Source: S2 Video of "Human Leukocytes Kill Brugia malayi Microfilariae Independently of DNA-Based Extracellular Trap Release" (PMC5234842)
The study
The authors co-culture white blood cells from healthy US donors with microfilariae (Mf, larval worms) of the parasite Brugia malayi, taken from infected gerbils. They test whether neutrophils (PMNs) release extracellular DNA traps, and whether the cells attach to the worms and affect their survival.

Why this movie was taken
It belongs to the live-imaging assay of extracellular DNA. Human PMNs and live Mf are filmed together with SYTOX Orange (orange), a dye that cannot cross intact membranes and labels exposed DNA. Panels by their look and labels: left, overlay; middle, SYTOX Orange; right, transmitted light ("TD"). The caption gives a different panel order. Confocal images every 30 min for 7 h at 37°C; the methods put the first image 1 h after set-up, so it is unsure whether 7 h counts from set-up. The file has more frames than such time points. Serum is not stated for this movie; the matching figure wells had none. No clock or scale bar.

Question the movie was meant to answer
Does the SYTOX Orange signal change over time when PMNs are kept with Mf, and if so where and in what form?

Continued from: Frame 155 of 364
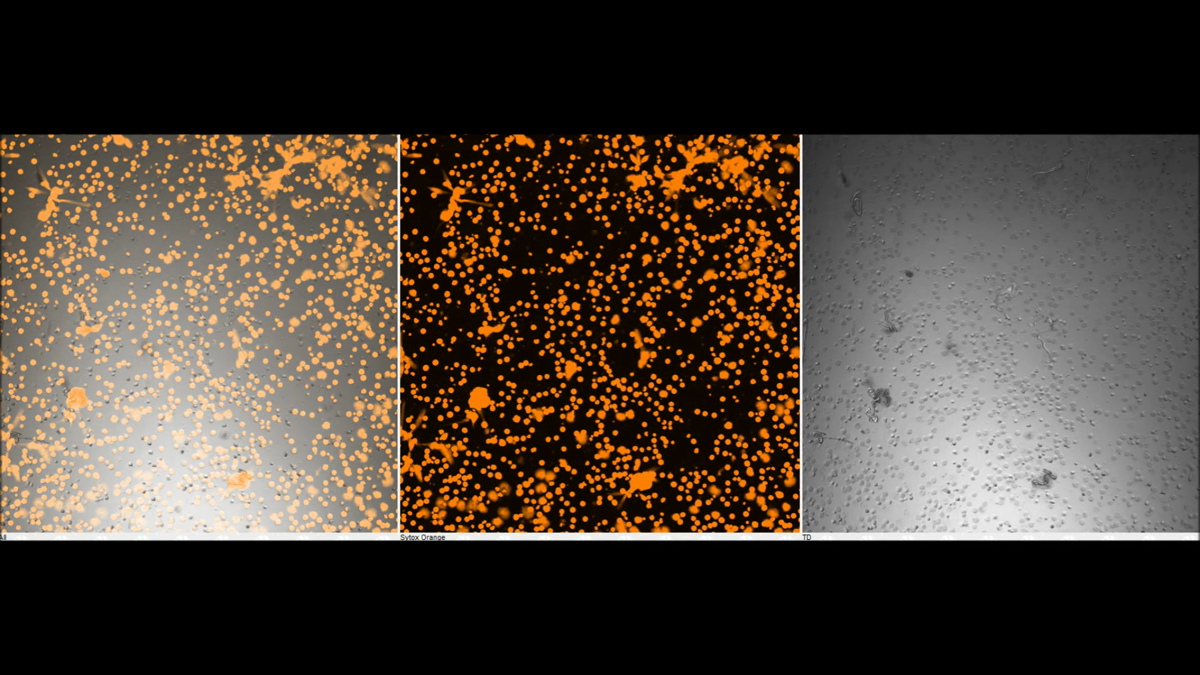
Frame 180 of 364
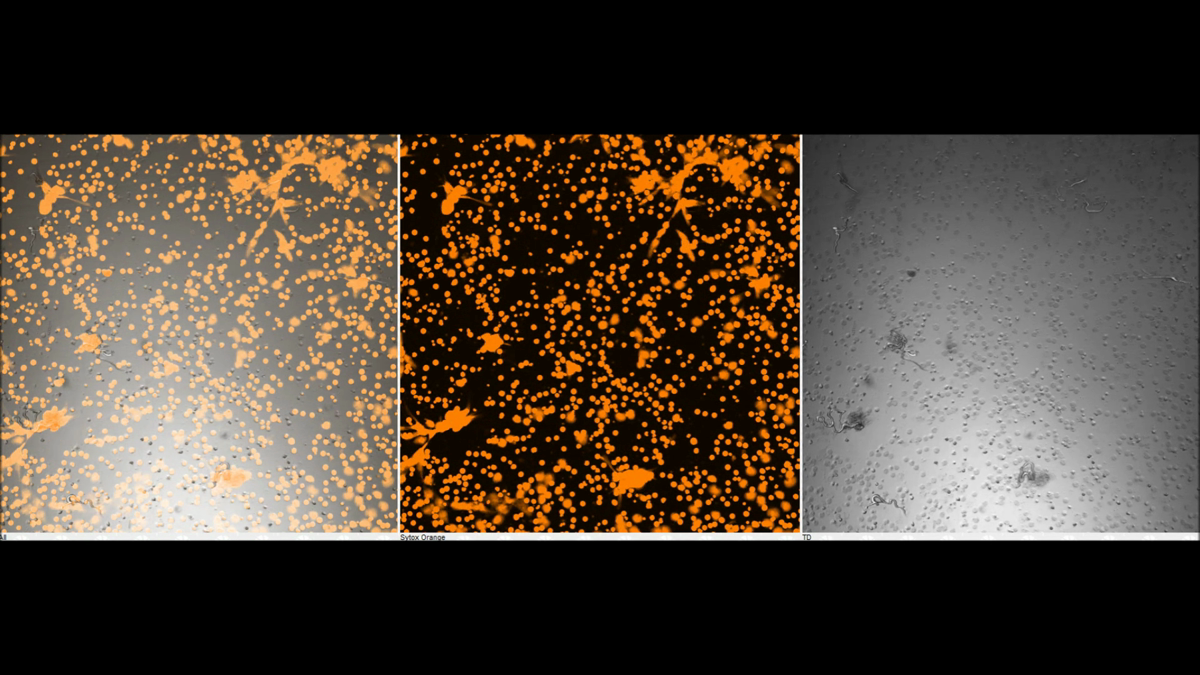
Neutrophil DNA now bridges separate aggregates, a step toward the connected material absent earlier. In the first of two steps, the large rounded clump shifts with its dark, worm-like body and sprouts tapering spikes, while a thin labelled strand extends toward it from material at the nearby edge. In the second, the two are joined by a thick, branching band with gaps between its arms. Cells beside the band have disappeared, so worms have probably swept them into it; fresh release could add DNA, but isolated SYTOX-positive cells elsewhere barely change.

Toward the upper edge, the broad mass becomes an arch with a long forked strand, probably cohesive chromatin under tension. Other clumps extend arms and then tighten, as expected if worms alternately stretch and bunch the DNA. Worm loops still project from some clumps and change posture, and another bent worm appears without a continuous coat, so entanglement remains uneven and has not visibly stopped movement. Trap identity still needs protein markers.

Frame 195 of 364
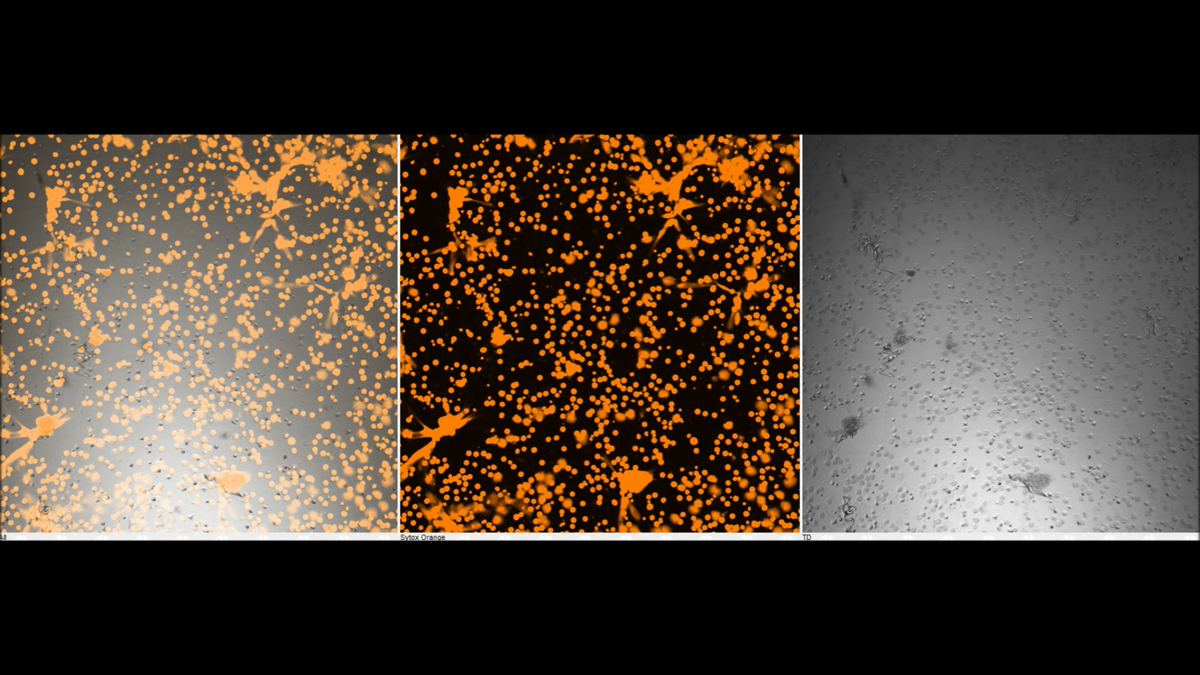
Cohesive neutrophil DNA is being pulled into new shapes at almost every aggregate at once, in a single step, most likely by worms tugging from within or beside it. The band near the edge shifts with its dark body and gains straight, tapering arms, and the lower clump draws out a skirt of strands. A clump on the far side, previously compact, now radiates thin strands where a worm-like body lies. Near the upper corner, another aggregate lengthens and adjoins new branched material beside a coiled worm.

The arch's forked strand persists but is shorter and bent at its root, where a worm now lies across it. The central clump shrinks, yet its worm still projects: the loops have swung into a tight zigzag beside the clump, with almost no label along them. That worm is therefore caught at one part of its body at most, while the rest thrashes freely. Isolated SYTOX-positive cells hardly change, so the DNA is mainly being redistributed. Attachment to DNA still does not show that any worm is immobile or dead.

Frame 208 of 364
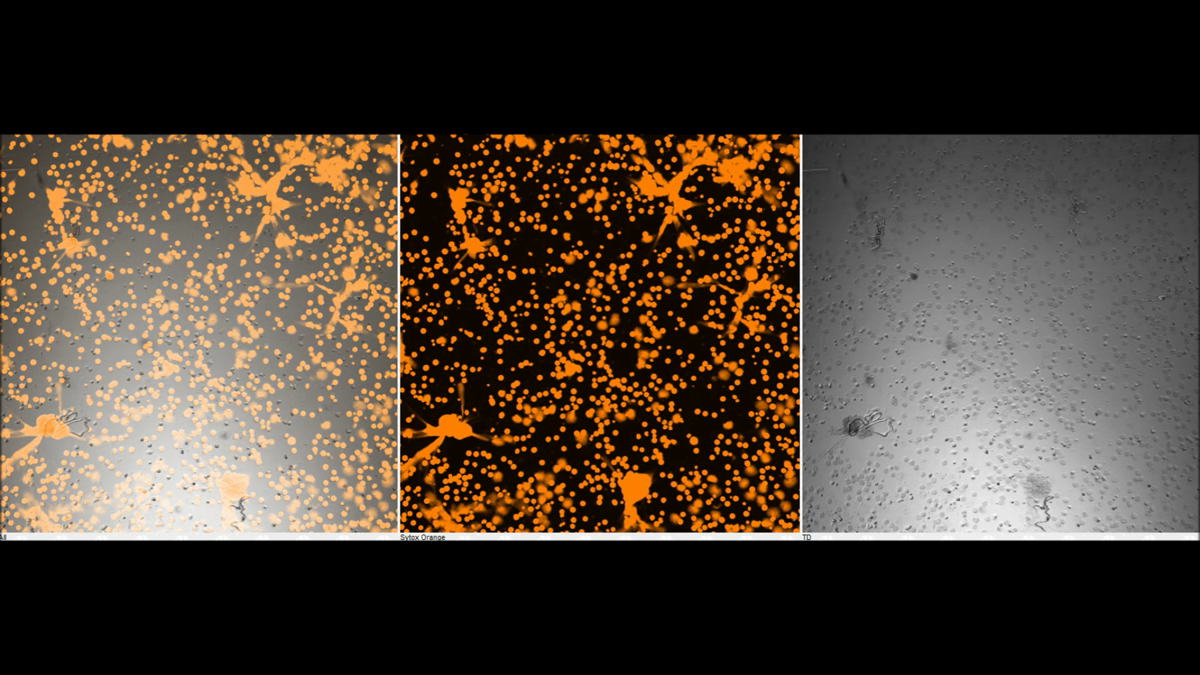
Worms inside the DNA aggregates are still moving and still reshaping them. In a single step, the dark body in the near-edge clump puts out several worm loops that carry little label, while its DNA mass becomes rounder. A blurred vertical strand appears above it, and another thin strand reaches a neighbouring group of labelled cells, as expected if sticky chromatin is pulled in new directions.

The small central clump disappears together with its dark body and its projecting worm, while isolated cells around it stay put. The worm probably carried it off, perhaps into the near-edge clump, but the gap between images hides the route and it may simply have left focus.

The lower clump's skirt of strands gives way to a broader mass, with a worm now extending below it. Near the upper corner, branched material tightens into a spiked knot. Isolated SYTOX-positive cells hardly change, so redistribution rather than new dye entry still dominates.

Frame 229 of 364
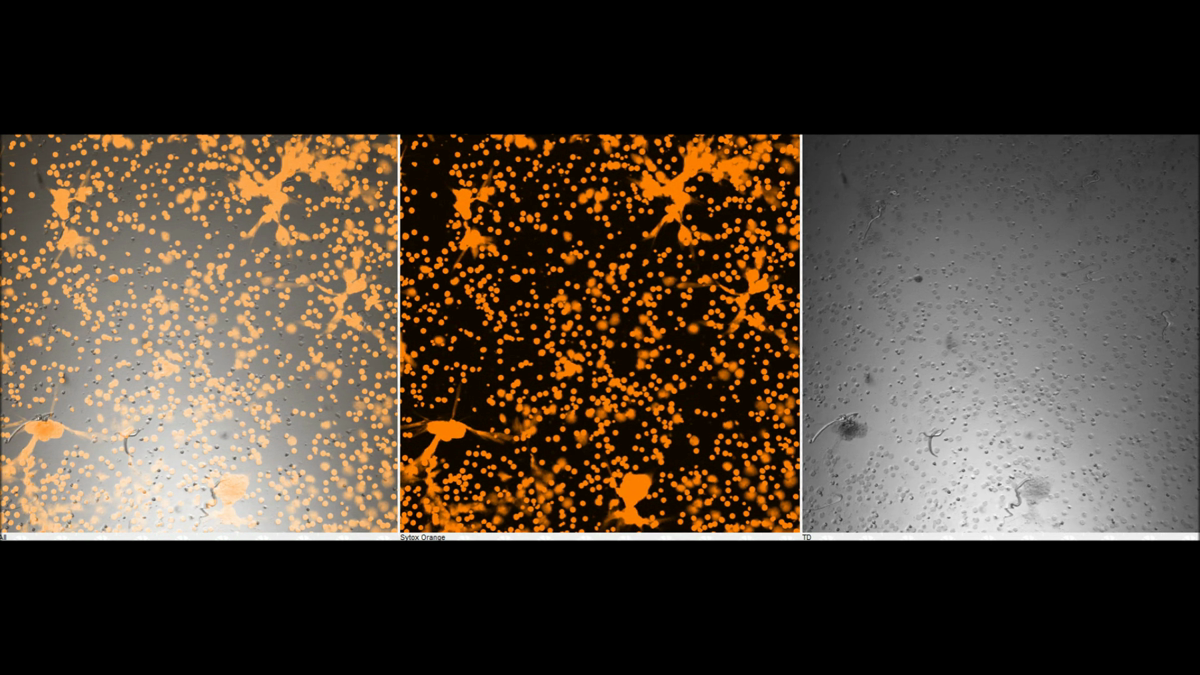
The neutrophil DNA now behaves more like an anchored network than loose clumps that worms carry about. Over two steps the near-edge aggregate stays almost in place and keeps most of its main arms: the thick one toward the edge persists, the blurred vertical strand thins and tilts, and the strand on the opposite side broadens, then bends. Arms that survive two successive images suggest cohesive chromatin stuck at both ends, perhaps tethering the aggregate.

Worms still move within this restraint. In the first step the loops beside the near-edge clump stretch into a thin zigzag and another loop projects on its other side; in the second the zigzag is gone and a worm extends far out from that other side. The worm at the lower clump curls, then bends out beside it. Another bent worm appears nearby without a DNA coat, so capture remains incomplete.

Near the upper edge, the branched mass thickens and merges with its neighbour. Isolated SYTOX-positive cells scarcely change, so gathering of existing DNA probably still dominates, though local release cannot be excluded.

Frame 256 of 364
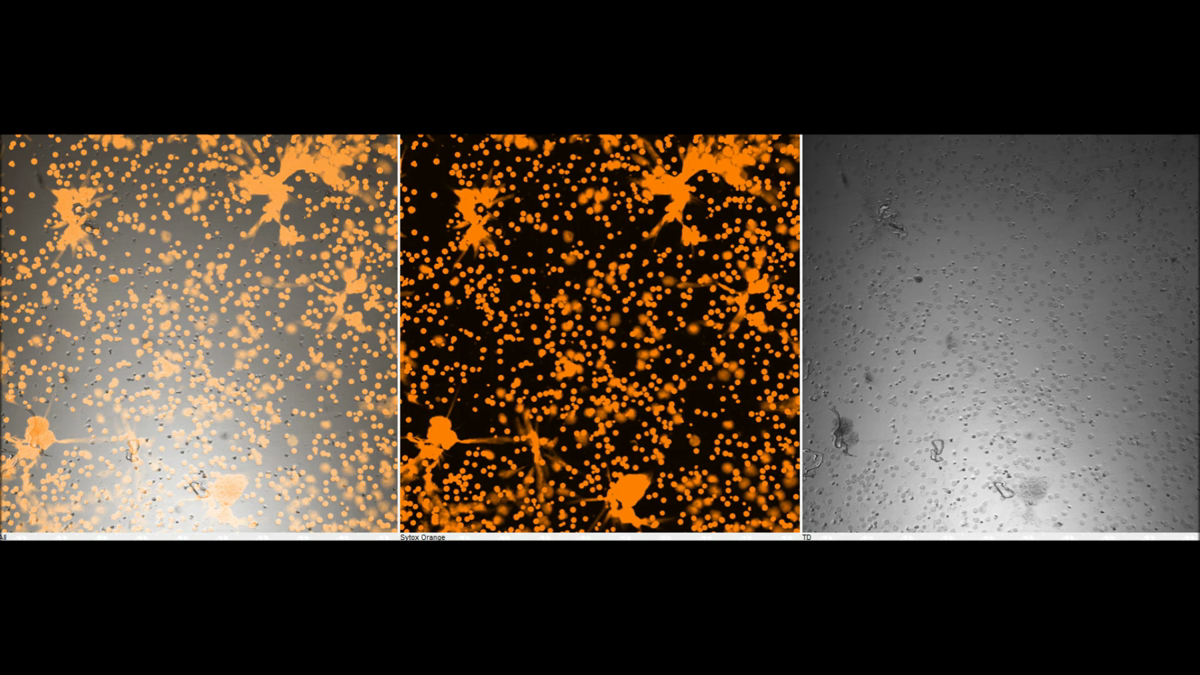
The neutrophil DNA network gains a second anchor, because cohesive chromatin now gathers around the bent worm that seemed uncoated in the last note. In the first of two steps, blurred material there becomes a star-shaped mass, joined to the near-edge aggregate by a strand many cell diameters long. In the second, that strand becomes thinner and straighter, as if under tension, and the star lengthens into a brush of filaments. The worm has probably pulled nearby loose DNA together by curling, although DNA coming into focus or fresh local release could contribute.

The worms still move within these attachments. The near-edge worm's dark body shifts and the strand above it tilts but persists. Near the upper corner, a worm coils as the surrounding DNA opens around a gap and radiates spikes, and the worm at the lower clump changes from extended to curled. Isolated SYTOX-positive cells hardly change, so capture is spreading mainly by redistribution, without visible immobilisation.

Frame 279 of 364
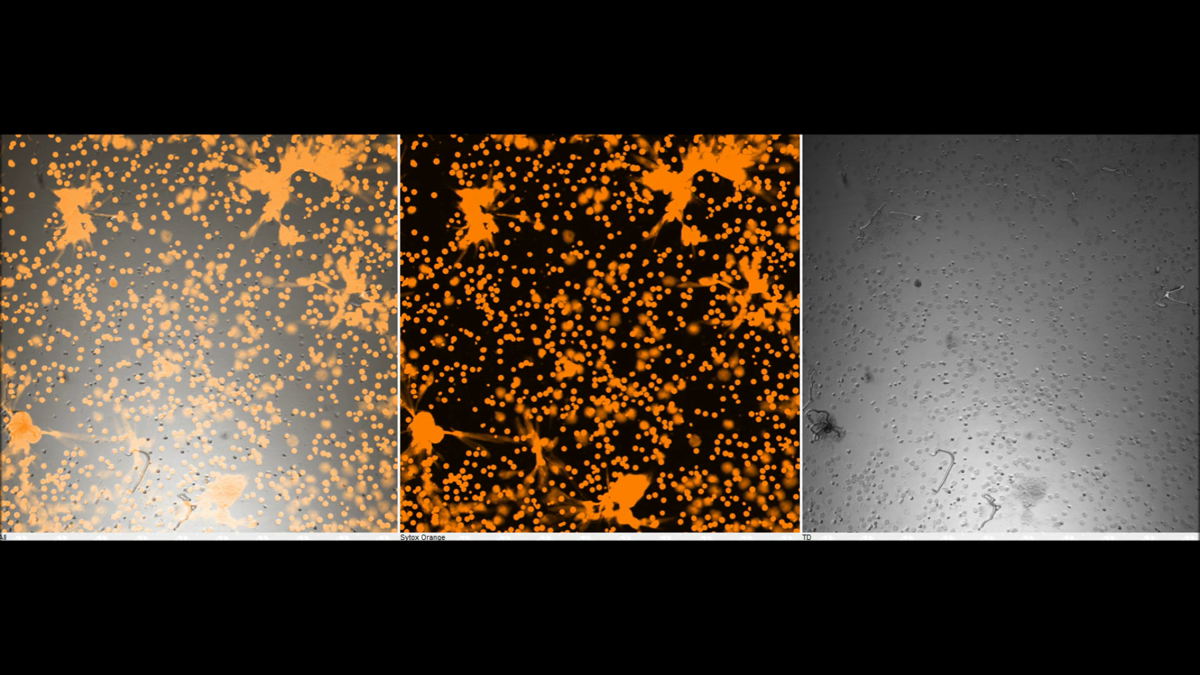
The neutrophil DNA tether now stretches without visibly breaking, which supports the two-anchor network. Over two steps the near-edge aggregate and its dark worm body shift away from the star-shaped mass, yet the strand between them persists, becoming longer and fanned while the star stays in place. Other attachments turn over: the strand above the aggregate disappears and new ones splay toward the edge. Cohesive chromatin probably yields and re-sticks as the worm pulls.

Worm loops first project on both sides of that aggregate, one lined by a thin, wavy labelled trace and the other without label, so coating is patchy even at one aggregate; both then draw back toward the mass. Near the upper corner, the gap in the DNA closes and a worm straightens out with a labelled strand along it, so DNA is probably coating or trailing from it.

The worm at the star uncurls into a long arc, but the star barely follows, so that DNA is probably also held by neighbouring cells or the substrate. Isolated SYTOX-positive cells hardly change, and worms remain motile.

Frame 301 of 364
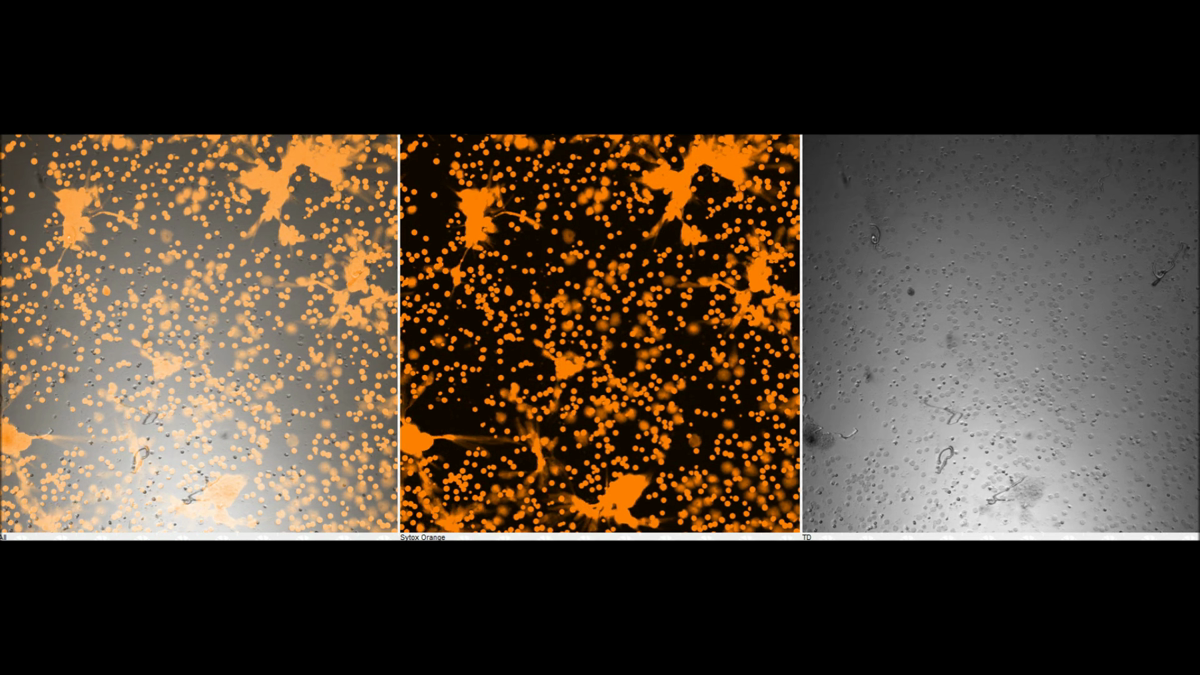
The DNA tether holds as its worm pulls farther away. In the first of two steps, the near-edge aggregate and its dark body slide partly out of view, yet the long strand to the star-shaped mass remains, straighter and still attached through the second step. The star again barely moves, supporting the idea that its DNA is also held by neighbouring cells or the substrate.

The second step brings a new site of gathering: near the centre, a loose group of labelled cells becomes a compact, tapered clump, and a worm without a continuous coat now lies a few cell diameters away. That worm probably swept cells and sticky chromatin together, though local release could contribute. Near the upper corner, a worm curls back into its aggregate and the trailing strand now carries a knot of DNA, probably gathered along it.

Worms at the star, lower and far-side clumps also change posture, while isolated SYTOX-positive cells hardly change, so capture still spreads mainly by redistribution, without visible immobilisation.

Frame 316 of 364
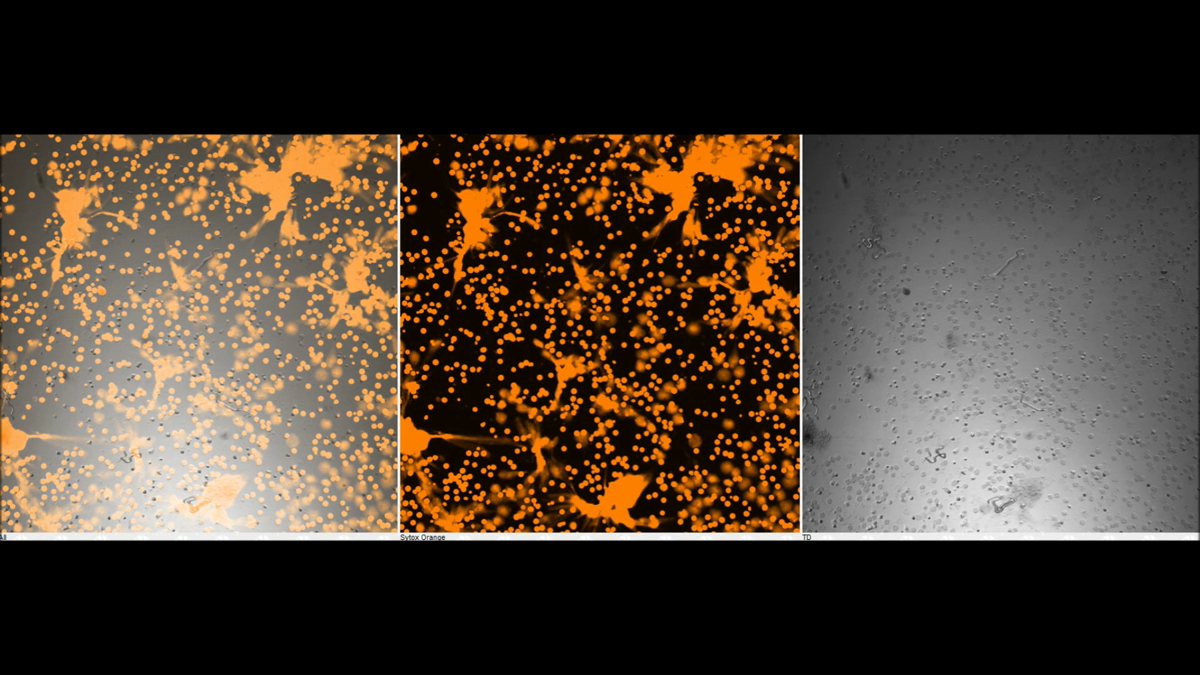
Worm-driven gathering of neutrophil DNA now spreads to another patch of the well. In a single step, a loose group of blurred labelled cells above the central clump becomes a spiky mass with fine filaments, and an extended worm without a continuous coat now lies beside it. As at earlier sites, the worm probably pulled sticky chromatin together in passing, although local release or DNA coming into focus could contribute.

The newly formed central clump already behaves as cohesive material: its compact body opens into branching arms with gaps, and one arm lengthens and thickens. The worm seen nearby is gone from that spot, so it may have pulled the arm out as it left. Near the upper corner, the knotted strand becomes a thick tail continuous with its aggregate, consistent with further accumulation.

The long tether to the star persists, while worm loops and new strands appear above the near-edge aggregate. Most isolated SYTOX-positive cells hold still, and worms remain motile.

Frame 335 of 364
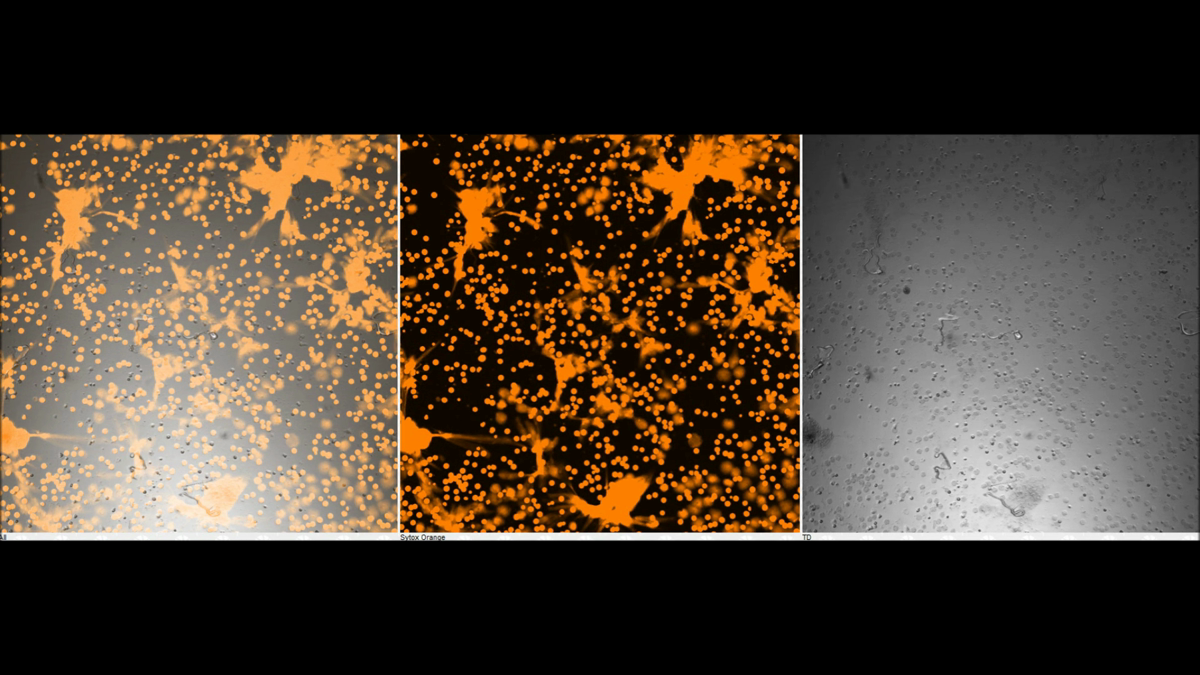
The worms keep drawing neutrophil DNA into new bridges and clumps, in a single step between unchanged stretches. Near the centre, blurred labelled cells give way to a star-shaped mass with tapering filaments, while the extended worm nearby is gone from its former place. A passing worm probably pulled this material together too, though local release or a focus change could contribute. The central clump keeps its body, but one arm swings upward and now leads into faint material beside a newly visible worm, as expected if its sticky chromatin is caught on that worm.

Above the near-edge aggregate, a worm lies at a new site with labelled cells and a thin, straight strand beside it. The long tether to the star seen earlier still holds. Near the upper corner, a worm loop extends below the aggregate, whose tail narrows, and the upper-edge mass opens around a wider gap. Worms therefore remain motile, while most isolated SYTOX-positive cells barely change.

